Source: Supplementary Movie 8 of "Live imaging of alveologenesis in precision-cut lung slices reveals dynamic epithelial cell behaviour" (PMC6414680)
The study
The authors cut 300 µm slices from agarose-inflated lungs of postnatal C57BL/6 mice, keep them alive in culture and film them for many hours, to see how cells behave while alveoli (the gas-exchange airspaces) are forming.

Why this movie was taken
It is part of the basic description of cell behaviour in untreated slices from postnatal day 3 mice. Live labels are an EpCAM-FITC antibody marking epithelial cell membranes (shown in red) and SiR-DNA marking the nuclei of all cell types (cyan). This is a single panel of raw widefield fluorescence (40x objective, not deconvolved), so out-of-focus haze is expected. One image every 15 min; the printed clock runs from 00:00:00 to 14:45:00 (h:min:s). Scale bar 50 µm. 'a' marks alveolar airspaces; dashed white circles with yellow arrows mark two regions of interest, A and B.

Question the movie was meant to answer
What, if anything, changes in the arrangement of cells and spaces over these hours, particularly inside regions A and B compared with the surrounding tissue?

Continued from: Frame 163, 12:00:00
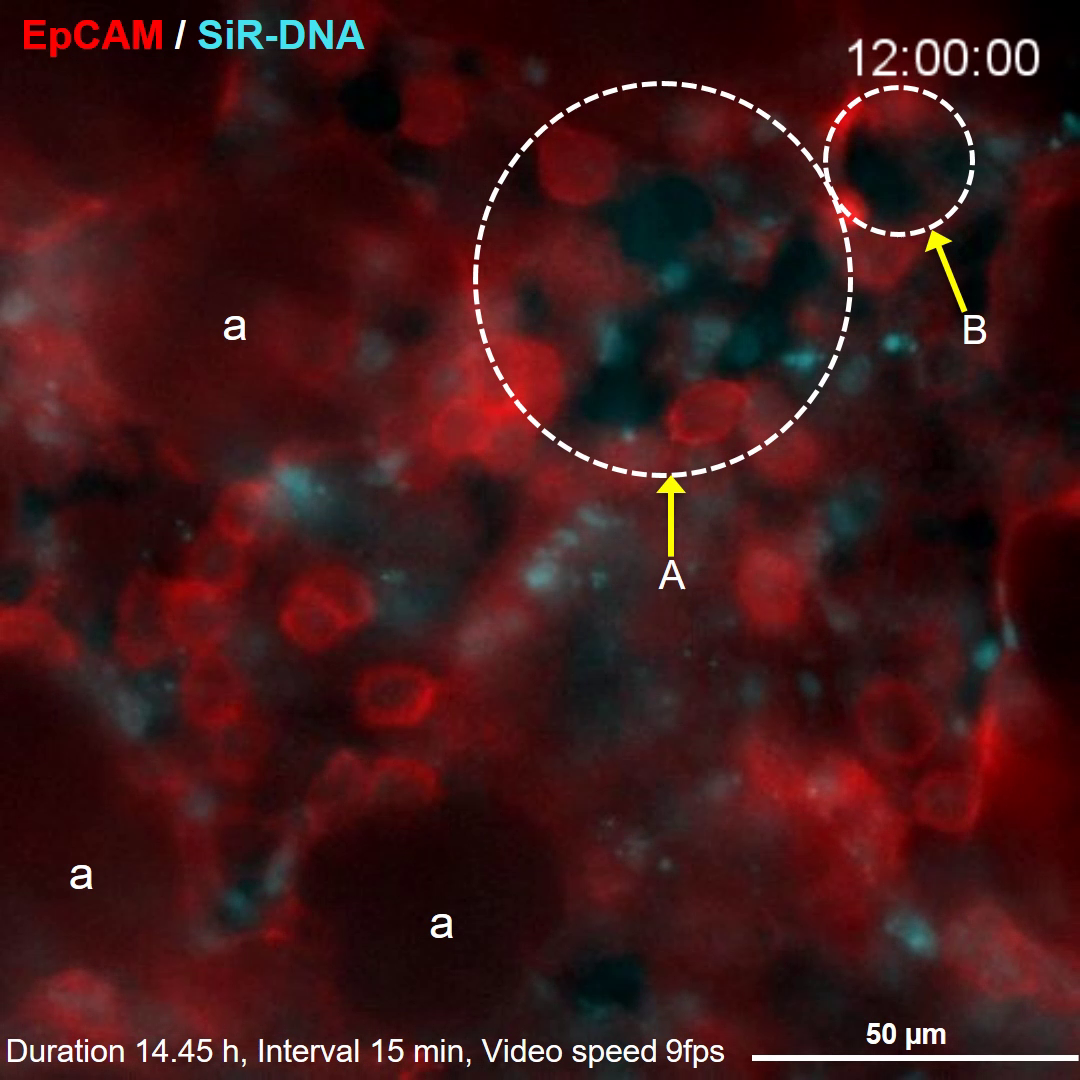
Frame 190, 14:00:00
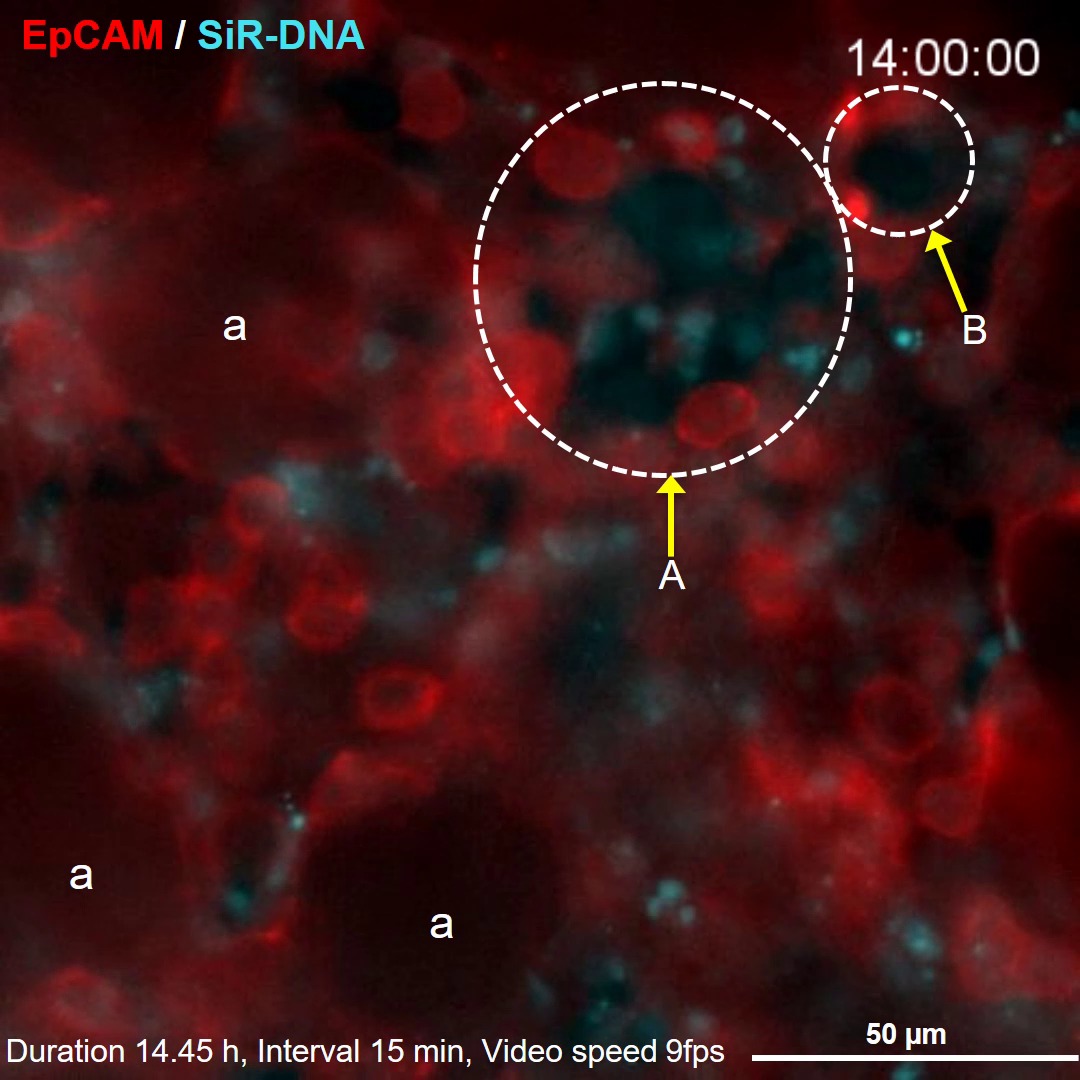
The upper and lower spaces in A now join around an EpCAM-positive island. The upper space resumes growing after its plateau, extending downward mostly between 12:30 and 13:00 to about 20 µm long. The join is not steady: the earlier neck closes, and from about 12:45 to 13:15 EpCAM-positive tissue and a small round nuclear body bridge it. The bridge opens from 13:30, and by 14:00 the upper space runs into the branch toward B, which reaches the cavity beside the lower type 2-like cell. Cells parting along this weak bridge, perhaps helped by fluid pressure, fit better than uniform swelling. A continuous epithelial lining is still not visible.

The round body on the bridge shifts toward the lower cavity by 13:30, and a tiny ring lies in the upper space at about 12:45–13:15. Either could be a leukocyte or a shed apoptotic fragment. The EpCAM-positive cell at A's top becomes distinct again by 13:30, probably the one that blurred earlier.

The isolated type 2-like pair completes about a quarter turn by 13:00, after which one cell narrows and blurs. B's centre smooths into an oval about 16 by 11 µm, with little net growth. The surrounding large airspaces hold their shape.

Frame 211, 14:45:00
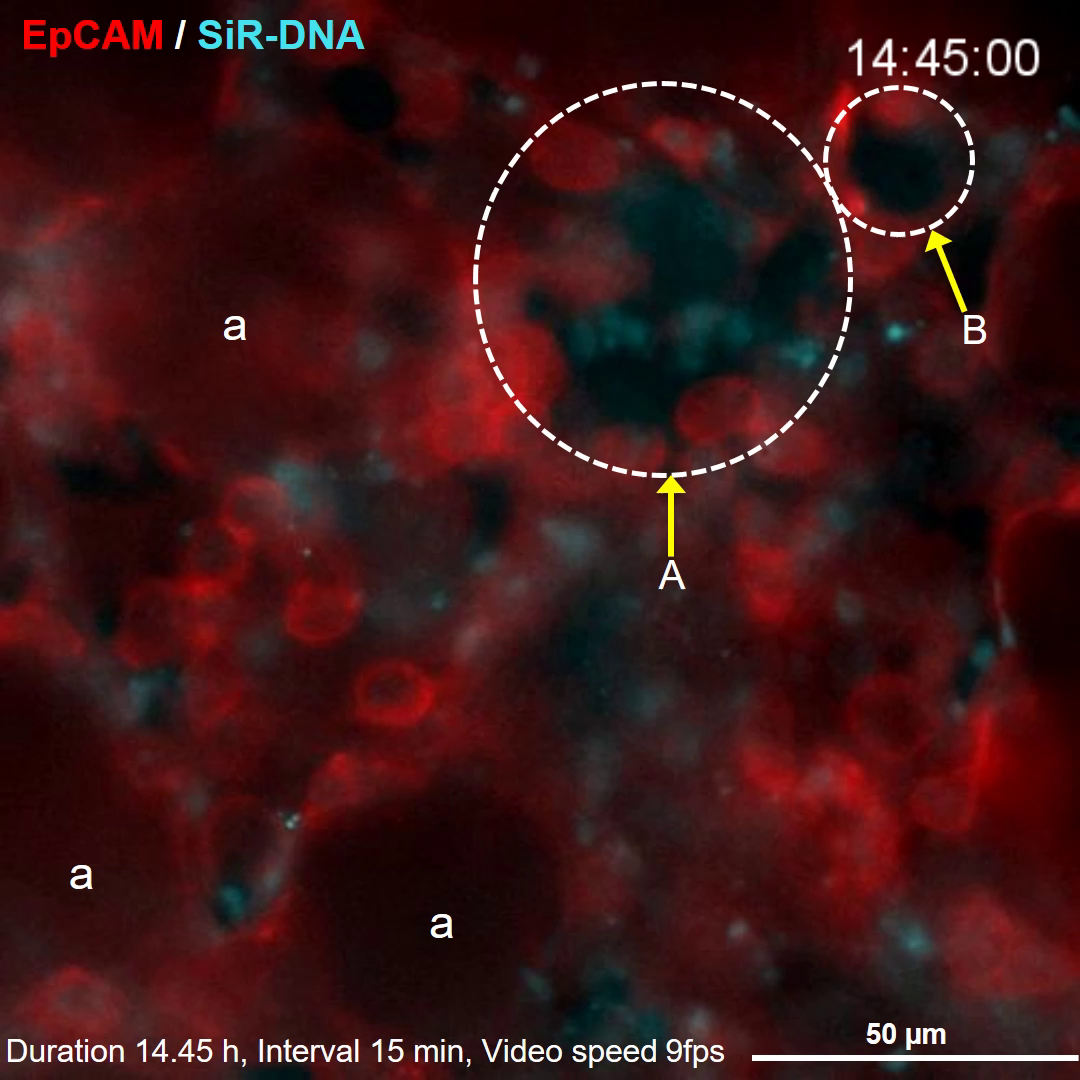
The joined spaces in A consolidate into one branched, EpCAM-poor cavity about 40 µm across, as the EpCAM-positive island left inside it shrinks. By 14:30 most of that island's EpCAM signal has gone, leaving clusters of nuclear bodies across the former bridge. A thin strand still separates the upper part of the branch toward B, but the branch opens into the cavity below. These bodies change shape and spacing between successive frames, so they are probably motile leukocytes or shed fragments rather than a tissue wall. The type 2-like cell at the lower margin stays put but blurs at the end, so focus contributes to some of the late detail.

Over the whole recording, cells in A have moved apart around pockets that enlarged and merged, and B has kept a smaller opening, now about 16 by 12 µm. The large airspaces keep their arrangement, although a pair of EpCAM-positive cells on the lower airspace's rim has become thinner and more drawn out, as type 2 cells do when they flatten into type 1 cells. This local remodelling fits early airspace formation, although A's smooth SiR-DNA haze could come from out-of-focus non-epithelial cells, and a continuous epithelial lining remains unproven.

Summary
In the distal lung at postnatal day 3, flat type 1 and cuboidal type 2 cells line airspaces over capillaries and mesenchyme. How new alveoli arise is debated: septa growing in, or epithelium ballooning out through mesenchymal rings (PMC11949025). Here, without breathing or blood flow, the tissue remodelled locally inside a largely stable framework. At 00:00 region A held mixed cells and an EpCAM-poor patch about 10 µm across. That gap grew mainly from 02:00 to 04:00, while lower pockets opened and linked from about 06:00 to 12:00. A neck joined the spaces at 10:30–12:00, closed again around 13:00, then opened widely by 14:00, leaving one branched cavity about 40 µm across. B's opening cleared by 04:00, narrowed at 06:00, grew most between 07:00 and 10:00, and ended about 16 by 12 µm. Elsewhere, a type 2-like pair turned about 90° between 09:00 and 13:00, and two cells on the lower airspace's rim thinned. Cell separation probably drove the opening, perhaps with fluid pressure. Non-epithelial nuclei moved fastest, and some probably belonged to leukocytes.

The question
Largely answered. Cells in A separated around small spaces that enlarged and merged, with the decisive merger at 13:30–14:00, and B's single opening grew roughly fourfold in apparent area after 04:00. The labelled airspaces and most type 2-like cells around them kept their arrangement. Apparent growth overstates real growth. In A, EpCAM-poor area rises about ninefold in these hazy frames, but only about 1.4-fold in the deconvolved version of the same recording, because haze hides gaps already present at the start, including one in B. Comparable tissue outside A loses EpCAM-poor area in that version, so the regional contrast stands. A single plane still cannot exclude vessel lumens or tissue loosening, and no continuous epithelial lining is resolved.

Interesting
The cavities in A and B lack the faint EpCAM haze seen in the labelled airspaces. They may be closed to the antibody, or lie over EpCAM-negative cells. I am confident of the difference but not of its cause. Confocal stacks with fluorescent dextran, agarose and endothelial labels would distinguish these.

A small EpCAM-positive cell travelled about 12 µm in 45 min (10:45–11:30) while its neighbours stayed put, then turned back. In similar slices even highly motile epithelial cells netted only 5–11 µm in 13 h (PMC7658195), so it may be an unusual epithelial cell or a leukocyte carrying antibody. Epithelial lineage labelling with a leukocyte marker would decide.

The isolated type 2-like pair rotated as a unit, with its outlines sharp until about 13:00. Active rotation is likely, though nearby tissue could have turned it. Actin or myosin inhibitors would test this.

Ring-shaped, lobed and fragmented nuclei recur, while SiR-DNA generally dims. Leukocytes clearing dying cells is one possibility, but confidence is low, since bleaching, dye loss or phototoxicity could contribute, and SiR-DNA itself can trigger DNA damage responses (PMC5962532). Ly6G and macrophage labels, a live caspase reporter and slices imaged only at the start and end would help.

